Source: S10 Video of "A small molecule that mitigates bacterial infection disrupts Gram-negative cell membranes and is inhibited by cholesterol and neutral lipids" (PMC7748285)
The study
The authors study JD1, a small lipophilic compound picked out in a screen of Salmonella-infected macrophages. They test how it acts on bacteria and whether, and at what dose, it affects mammalian cells.

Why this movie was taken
It is one of a dose series (0.25 to 64 µM) on the host cell side. RAW 264.7 mouse macrophage-like cells, with no infection step described, were stained with the lipophilic membrane dye Nile red (red), kept in medium with a low level of the dye, and given 2.0 µM JD1. The grey image appears to be transmitted light. The printed label reads "D13 2 uM"; the dose matches the caption, but the meaning of "D13" is not explained. Single panel, live confocal imaging, 40x; the fluorescence is described as maximum projections of five planes over 15 µm. One frame per hour, printed clock 0 to 16 hours, 17 frames. Scale bar 20 µm.

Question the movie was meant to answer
Over 16 hours at this dose, what happens, if anything, to the cells' number, shape and Nile red staining, and when?

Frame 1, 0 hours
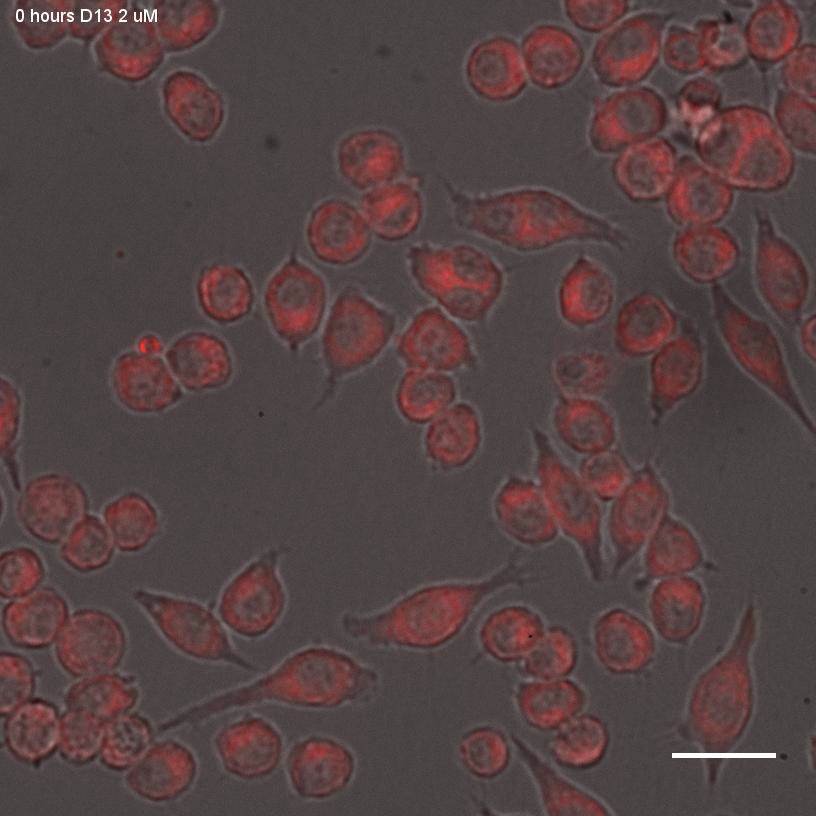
These RAW 264.7 cells are a mouse macrophage-like line that adheres, crawls, engulfs particles and divides, roughly twice a day or less in typical culture. All of this depends on a sealed plasma membrane, energised mitochondria and a remodelling actin cortex. Nile red fluoresces in lipid surroundings, so it reports internal membranes such as the ER and Golgi, plus any lipid droplets, and is not a direct viability dye. JD1 is lipophilic and could enter these same membranes; the experiment asks whether 2 µM harms the host cells through swelling, blebbing, lipid accumulation, detachment or stalled division.

At hour 0 the population looks largely healthy. Most cells are compact and round, about 10–13 µm across, often in small clusters, while others are spread into spindles with tapering processes, a normal mixture for this line. Nile red fills the cytoplasm, strongest beside the nucleus where the ER and Golgi are probably concentrated, and leaves the nuclei dimmer; few droplet-like spots stand out. Two separate cells appear to hold two nuclei, and so does a large cell about 18 µm long in the upper cluster, unless it is two overlapping cells; failed cytokinesis or fusion could explain them. A crumpled, refractile body beside that cell may be debris, a dying cell or a cell perched on its neighbours. A pale, ill-defined cell and a small bright vesicle on another cell suggest some background damage, too early to attribute to JD1.

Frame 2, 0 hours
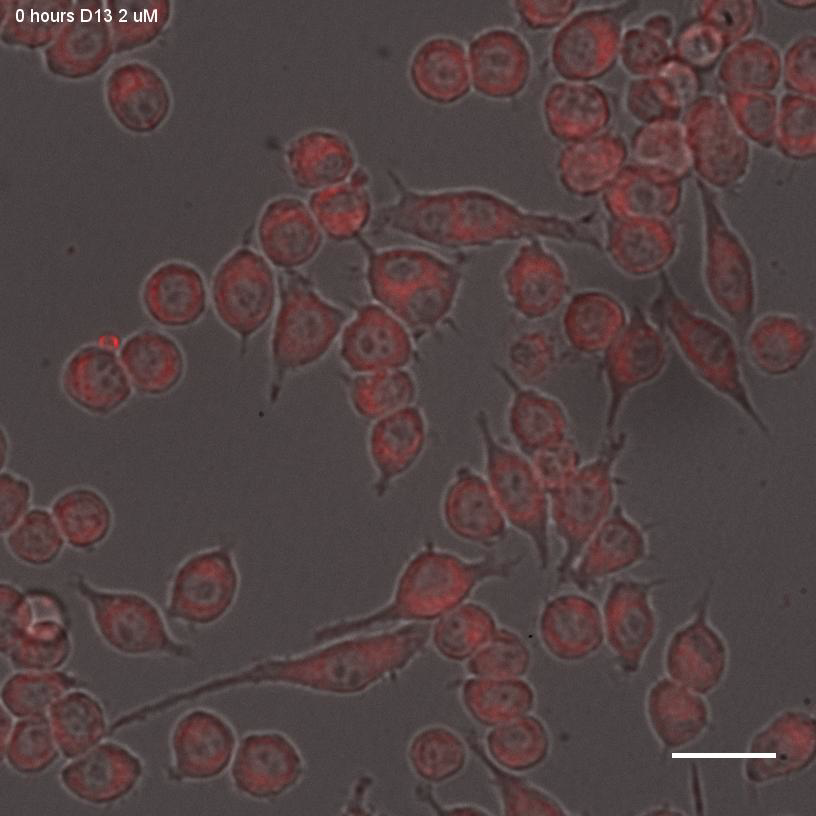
The macrophages are still adhering and remodelling their cortex, so 2 µM JD1 has caused no general collapse so far. The clock still reads 0 hours, but cells have changed too much for a repeat image; by the stated schedule, about an hour has probably passed. One elongated cell has drawn out a much longer tail, and the binucleate cell in the middle has spread and put out short spikes, which takes actin assembly and ATP.

A large spindle cell at the lower right now appears as two smaller cells in contact. This is probably a division, though mitosis itself was not caught. In the left cluster, a smooth round cell has given way to overlapping refractile bodies, from either division or damage.

Nile red remains cytoplasmic but has dimmed by about a quarter across the whole population and looks more even, with fewer bright perinuclear patches and no droplet build-up. A drop this uniform is probably dye re-equilibrating after the staining wash, not lipid lost from particular cells. The pale cell is now smaller and separated from its neighbour, consistent with pre-existing damage.

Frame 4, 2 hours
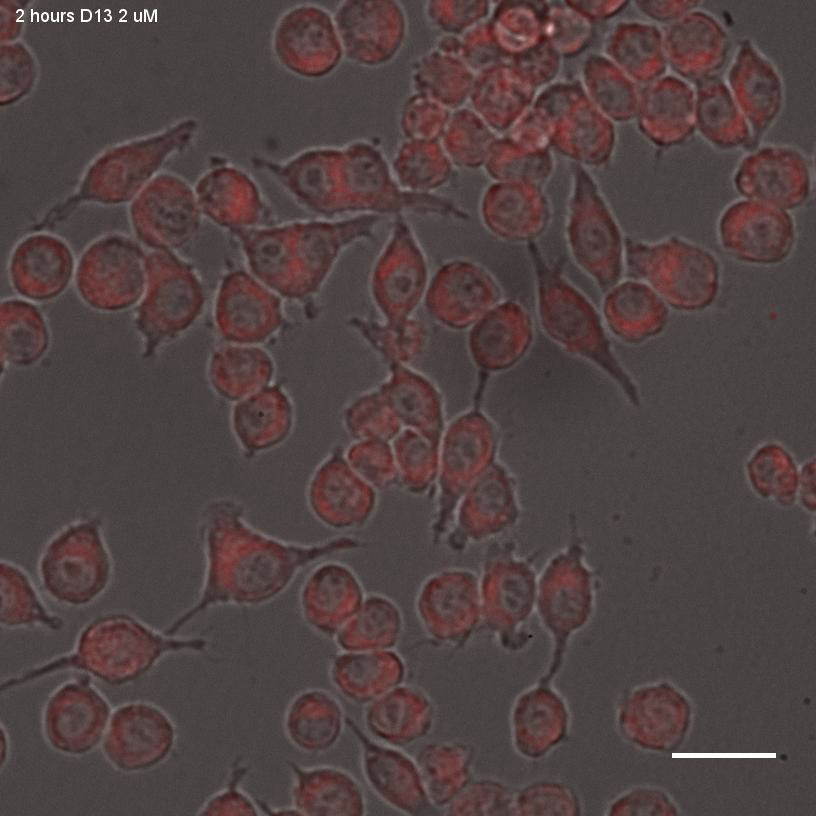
Over these roughly two hours the macrophages keep dividing, spreading and retracting, so 2 µM JD1 has not yet shut down their cytoskeleton or energy supply. In the central cluster, a spindle cell has been replaced by two small, rounded cells in contact. This is probably another division, with mitosis again missed by hourly sampling. At the margin of the upper clump, small cells appear where a larger one lay, probably a further division. The presumed daughters from the earlier division now lie apart, joined by a thin process.

A rounded cell in the left group has stretched into a spindle, and the cell beside the long-tailed one has spread into a broad triangle. The two separate binucleate cells still show both nuclei, with Nile red-rich membranes between them.

The pale, damaged cell is now touched by processes from the cells on either side. They may be starting to engulf it, but uptake is not shown. Refractile bodies and a few knobbly cells persist in the upper clump; cells perched on their neighbours after division or a limited background of damage could both give this look. Nile red stays cytoplasmic, without droplet build-up. The field has shifted by about 20 µm, so cell counts are not directly comparable.

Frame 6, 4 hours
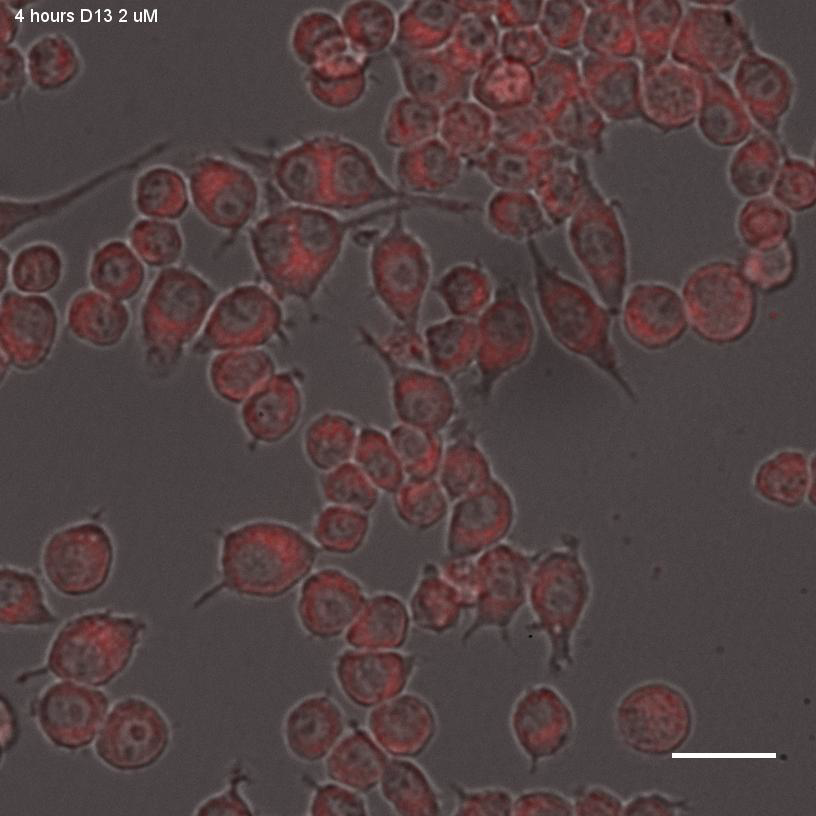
The macrophages are now dividing at several sites, so 2 µM JD1 does not block entry into mitosis or cytokinesis here. The round cell below the upper clump first becomes larger and smoother, with even Nile red and no distinct nuclear zone, then is replaced by two smaller cells. A round cell in the central cluster goes through the same sequence. It fits mitotic rounding, in which a stiffened cortex rounds the cell and the nuclear envelope breaks down. Small pairs also replace a round cell of the central pair and two in the left group. Two more cells, beside the spindle pair and near the scale bar, have just rounded, probably for mitosis, though early injury could look similar.

One daughter of the central pair was briefly refractile, perched against its sister, then looked normal, so an overlapping refractile body can be a fresh daughter and not damage.

The large spread cell has pulled in most of its processes, while both separate binucleate cells persist undivided. The pale, damaged cell remains between its neighbours, so engulfment is still unproven. Nile red shows no droplet build-up, and no widespread blebbing has appeared.

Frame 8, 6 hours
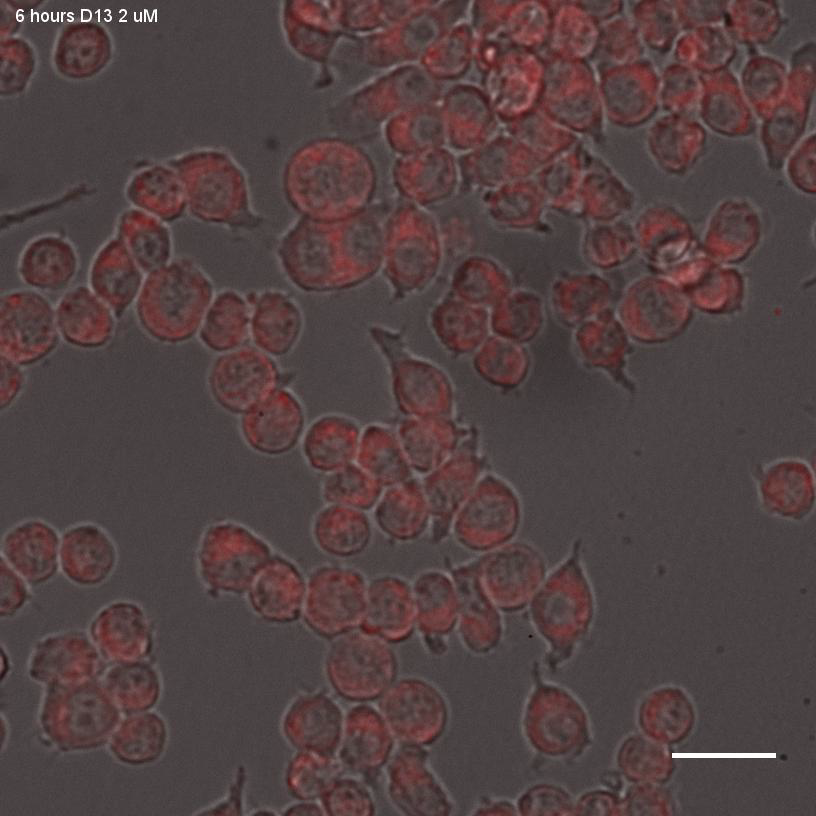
The macrophages keep proliferating through this roughly two-hour interval, so 2 µM JD1 is not stopping cells from completing the cycle. The round cell near the scale bar becomes two smaller cells, which favours mitotic rounding over early injury. The triangular cell in the centre rounds and then gives a pair, as does the isolated cell at the lower left. Nearby, a trio made up of the tailed cell and two round ones becomes five: one round cell first turns into a smooth sphere with no visible nucleus and then gives two small cells, and the tailed cell also appears to become two. The lower of the two right-hand spindles is replaced by two cells, one keeping a tail.

The upper binucleate cell is now one sphere about 17 µm across, with even Nile red and no visible nuclei. It is probably entering mitosis with both genomes, though swelling could look similar. The other stays binucleate and has retracted its processes.

The pale, damaged cell is no longer between its old neighbours. A similar faint, Nile red-stained body lies beside the former long, narrow cell, so it has probably been carried or shrunk, with no sign yet that it was engulfed. Refractile bodies persist in the upper clump and appear among the right-hand cells, where stacked daughters may explain them. There is no general blebbing or droplet build-up.

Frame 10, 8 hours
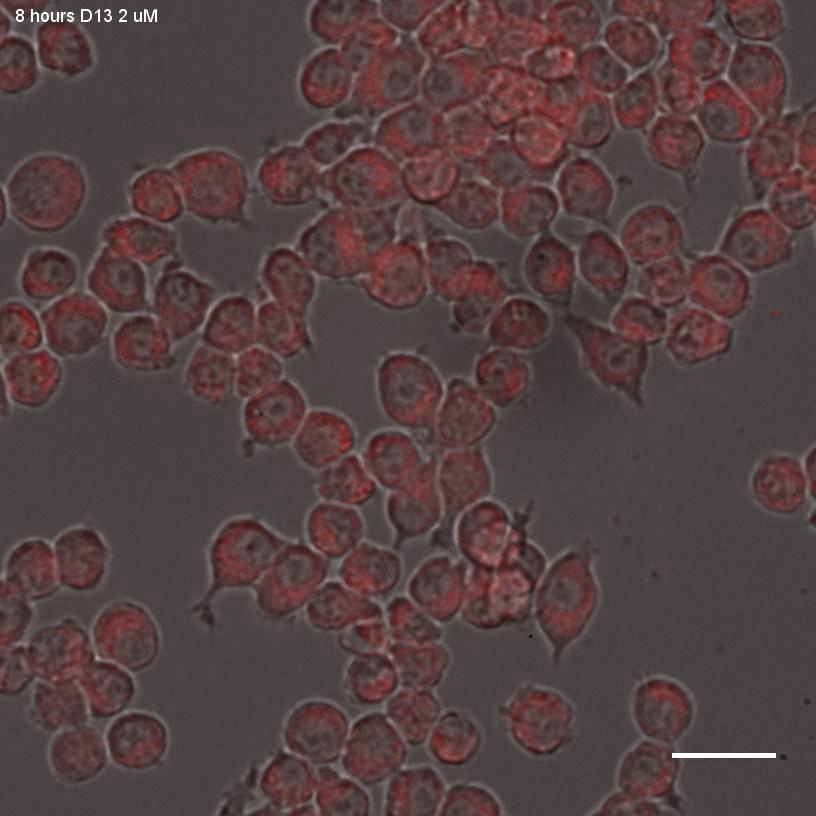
The macrophages go through another wave of division, so 2 µM JD1 still allows spindle assembly and cytokinesis at 8 hours. Large, smooth spheres are replaced by pairs at several sites, including the left chain, the lower central column and the right-hand group. Most refractile bodies there have resolved into ordinary-looking cells, supporting the reading of stacked fresh daughters over damage. Those beside the large right-hand spindle have just appeared and remain unresolved.

The giant sphere has been replaced by apparently three cells of unequal size. Entry into mitosis now looks likelier than swelling, and extra centrosomes could have caused a multipolar split, though a neighbour may have moved in. Beneath it the second binucleate cell first seemed to give way to smaller cells, yet a large outline in its place again shows two nuclei on either side of a Nile red-rich band. It may have stayed binucleate under overlapping neighbours, or these may be two closely pressed or re-merged daughters, so its division is unproven.

At the left edge, a tailed cell has rounded to about 14 µm with even Nile red, probably entering mitosis. A faint body persists near the former binucleate cell, probably the pale, damaged cell. Nile red shows a few small bright spots but no general droplet build-up.

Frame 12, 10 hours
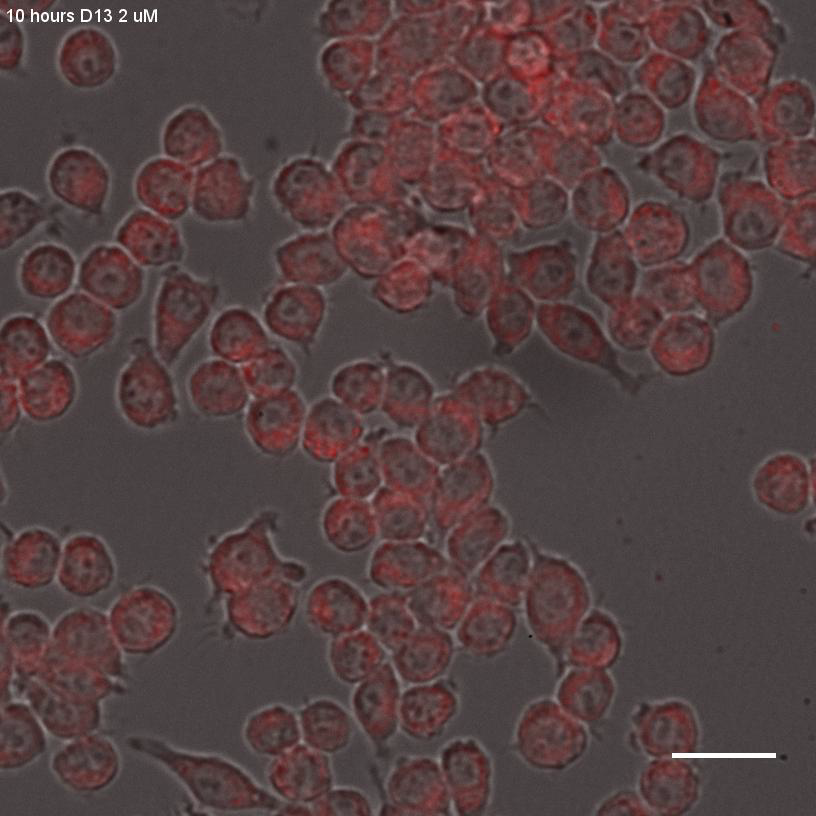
The macrophages keep completing divisions, so at the 10-hour mark 2 µM JD1 still leaves the cell cycle and cytokinesis working. Two smaller cells now occupy the place of the large sphere at the left edge, supporting mitotic rounding, although a cell at the border could have moved in. Its neighbour rounded up within this interval and now appears to be two cells. Pairs also replace a large cell in the central column and one near the bottom.

The refractile bodies beside the large right-hand spindle have resolved into ordinary-looking cells, so stacked daughters now explain them better than damage. New pale, overlapping bodies under the upper clump remain unresolved.

One isolated round cell at the lower right is a daughter of the first-hour division. It has lost its tail and grown larger without dividing again, as expected in interphase, so roundness alone does not prove mitosis. Its sister, the large right-hand spindle, has also enlarged and not divided. Other cells still remodel actin: a long spindle has extended at the lower left, while the formerly tailed pair has retracted into a compact shape with short projections. Nile red remains cytoplasmic and granular, without general droplet build-up.

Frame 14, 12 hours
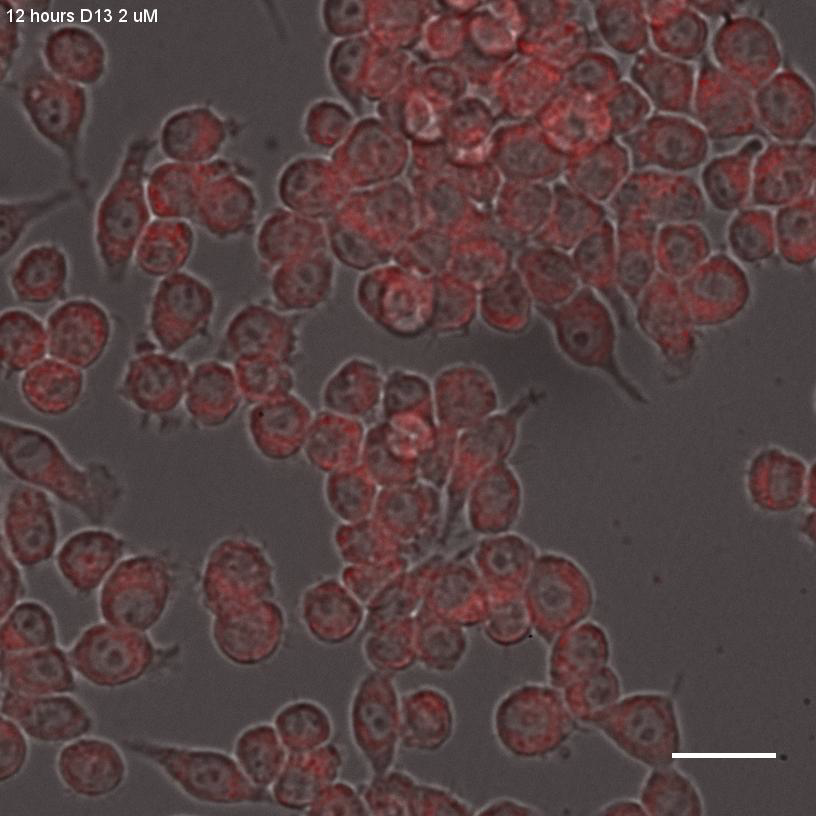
Spreading and migration now stand out more than division. The macrophages can still reorganise actin, adhesion and membrane at 12 hours, which argues against energy failure at 2 µM JD1. The large cell beside the lower central column first flattens into a broad, thin sheet, then pulls back to a rounded shape. Near the scale bar a round cell becomes triangular, and at the left edge elongated cells appear, one with a ruffled front and another with a long tail. The formerly tailed pair loses most of its projections.

I see no unambiguous new division, but hourly sampling and crowding could hide some, so this does not show an arrest. The large round lower-right cell remains undivided.

Refractile bodies, stained by Nile red, sit over cells in the upper clump, and one has appeared in the central column. Crowded cells, perhaps fresh daughters, are probably stacking there, though local injury remains possible. Nile red stays cytoplasmic, without general droplet build-up, and there is no widespread blebbing or detachment.

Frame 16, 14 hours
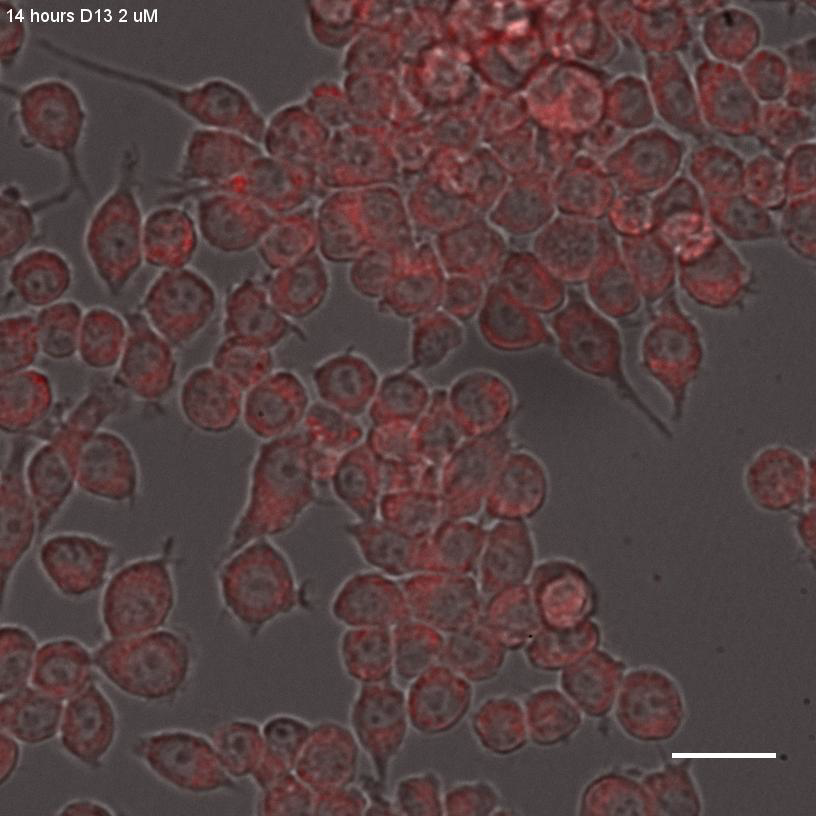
The isolated round cell at the lower right has divided. It became a bigger, smoother sphere with even Nile red and no visible nucleus, and was then replaced by two small cells. It was itself born in the division seen in the first hour, so this one lineage has run a whole cell cycle, birth to division, in about 14 hours with 2 µM JD1 present. That covers growth, DNA replication, mitosis and cytokinesis, and does not suggest an arrested or stalled cell.

Migration is also brisk. The ragged-edged cell at the lower margin of the upper clump apparently crawled some 25–30 µm into open space as a spindle, then returned to the clump's edge, which requires cycles of actin protrusion and adhesion turnover. One of the isolated pair beside the central column seems to have stretched out to join it.

Refractile, Nile red-bright bodies have become more prominent in the crowded upper clump, and one sits within the outline of a lower-right cell. Stacked cells, engulfed material or local injury could explain these; bleb-like collapse is not widespread. Nile red otherwise stays cytoplasmic, with one bright spot in the left group.

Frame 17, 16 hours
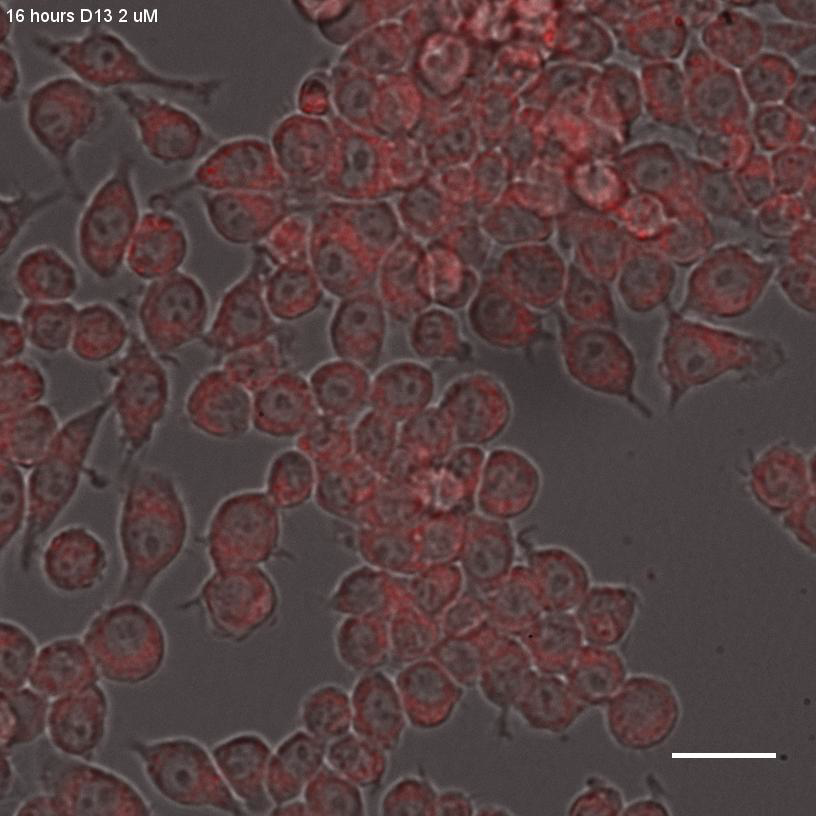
The macrophages are still crawling and remodelling their cortex at 16 hours, so 2 µM JD1 has not caused late collapse. Below the upper clump, the long-tailed cell has pulled in much of its tail, while its neighbour has spread into a triangle with a thin, ruffled sheet, probably an actin-driven lamella. A large spread cell beside the central column has rounded up next to its partner.

No new pair is clear, but the outermost cell at the lower right, which still showed its nucleus an hour ago, is now a smooth sphere about 13–14 µm across with even Nile red and no visible nucleus. It has probably just entered mitosis, though the movie ends before it divides.

Ordinary-looking cells now occupy the place of the lower-right cell that held a refractile body, which favours stacking over injury there; one of them holds a small Nile red-bright inclusion, so some uptake is still possible. New bodies in the central column and clump remain unresolved. One small, dense, Nile red-bright body at the clump's left edge may be a dying cell.

Over the whole movie, cells became much more numerous, with divisions from the first hours to about 14 hours, and Nile red showed no sustained droplet build-up. Without an untreated comparison, slight slowing or low-level death cannot be excluded.

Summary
RAW 264.7 macrophages grow, round up, divide and re-spread, which needs intact membranes, ATP and a dynamic actin cortex. Nile red marks their lipid-rich internal membranes, probably mostly ER and Golgi. In 2 µM JD1 this system kept running. Presumed divisions appeared from the first hours, became frequent at about 4–10 hours, and were last clearly seen at about 14 hours; one more cell was probably entering mitosis in the last frame. Cells rounded into smooth spheres, lost the Nile red-dim nuclear zone, and were replaced by smaller pairs, as expected for mitosis and cytokinesis. One isolated cell, born in the first hour, divided again about 14 hours later, so a complete cell cycle fits inside the treatment. By 8 hours most cells were compact and clustered. By 12–16 hours the clusters had become crowded and apparently stacked, while cells at their edges and in open areas stretched, crawled and formed ruffled sheets. Nile red dimmed by about a quarter in the first hour, then stayed cytoplasmic and finely granular, with a few bright spots but no sustained droplet build-up. Swelling, blebbing or detachment never spread through the population. A pale, damaged-looking cell was present from the start.

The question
Largely answered for gross toxicity. Cells in view rose from about 80 near 2 hours to at least 135 at 16 hours by hand count, roughly 1.7-fold; the Nile red-covered area grew by the same factor. Stacking hides cells, so the true rise is probably larger; migration also makes it approximate. Shape changed reversibly, through rounding, division, spreading and crawling, rather than by collapse. The early loss of Nile red was the same at 0.25 and 32 µM, so it is probably dye re-equilibrating after the wash. Later, brightness changed by only about 10–15% and graininess per stained area stayed nearly flat. The same measures detect effects in the matching movies: at 4 µM the cells still multiply but Nile red-bright spots become clearly more frequent from about 6–8 hours, and at 32 µM cells lose shape, bleb and collapse within about 2–4 hours. The covered area grew about 1.6-fold at 0.25 µM, so no slowing is evident at 2 µM. I therefore see no gross toxicity and no time of onset. Each printed clock label except the last covers two hourly frames, so times are good to about an hour. One field per dose, no vehicle movie for this assay and no death marker mean that slight slowing, subtle lipid change or low-level death cannot be excluded. The movie also cannot show how much JD1 entered the cells.

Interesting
1. A large binucleate cell became a sphere about 17 µm across by 6 hours and apparently three unequal cells by 8 hours. This could be multipolar mitosis through extra centrosomes. Confidence is low, because a neighbour may have moved in. The binucleate cell beneath it seemed to break up and then again showed two nuclei, so overlap or re-merged daughters are possible. Binucleate cells were there at hour 0, and RAW 264.7 cultures form multinucleated cells even without osteoclast-inducing stimulation (PMC6097532), so JD1 need not be the cause. Test with histone and centrosome reporters at 2–5 minute intervals, with and without JD1.

2. Refractile, Nile red-bright bodies recur in crowded clusters, and several later gave way to ordinary-looking cells. They are just as plain in crowded clumps at 0.25 µM. Stacked fresh daughters are likely for most (moderate confidence), but engulfed corpses or injury could explain others, including the small dense body at the upper clump's left edge at 16 hours. Test with confocal z-stacks, a caspase reporter and a membrane-impermeant death dye.

3. The round lower-right cell that divided at about 14 hours was not a late starter: it was born within the first hour, giving a birth-to-division time of about 13–15 hours. Its sister grew large over the same period but was lost in the crowd, so sisters cannot be compared. That one timing is fairly sure; whether JD1 lengthens the cycle slightly is unknown. Test with FUCCI reporters and lineage tracking of many cells against vehicle controls.

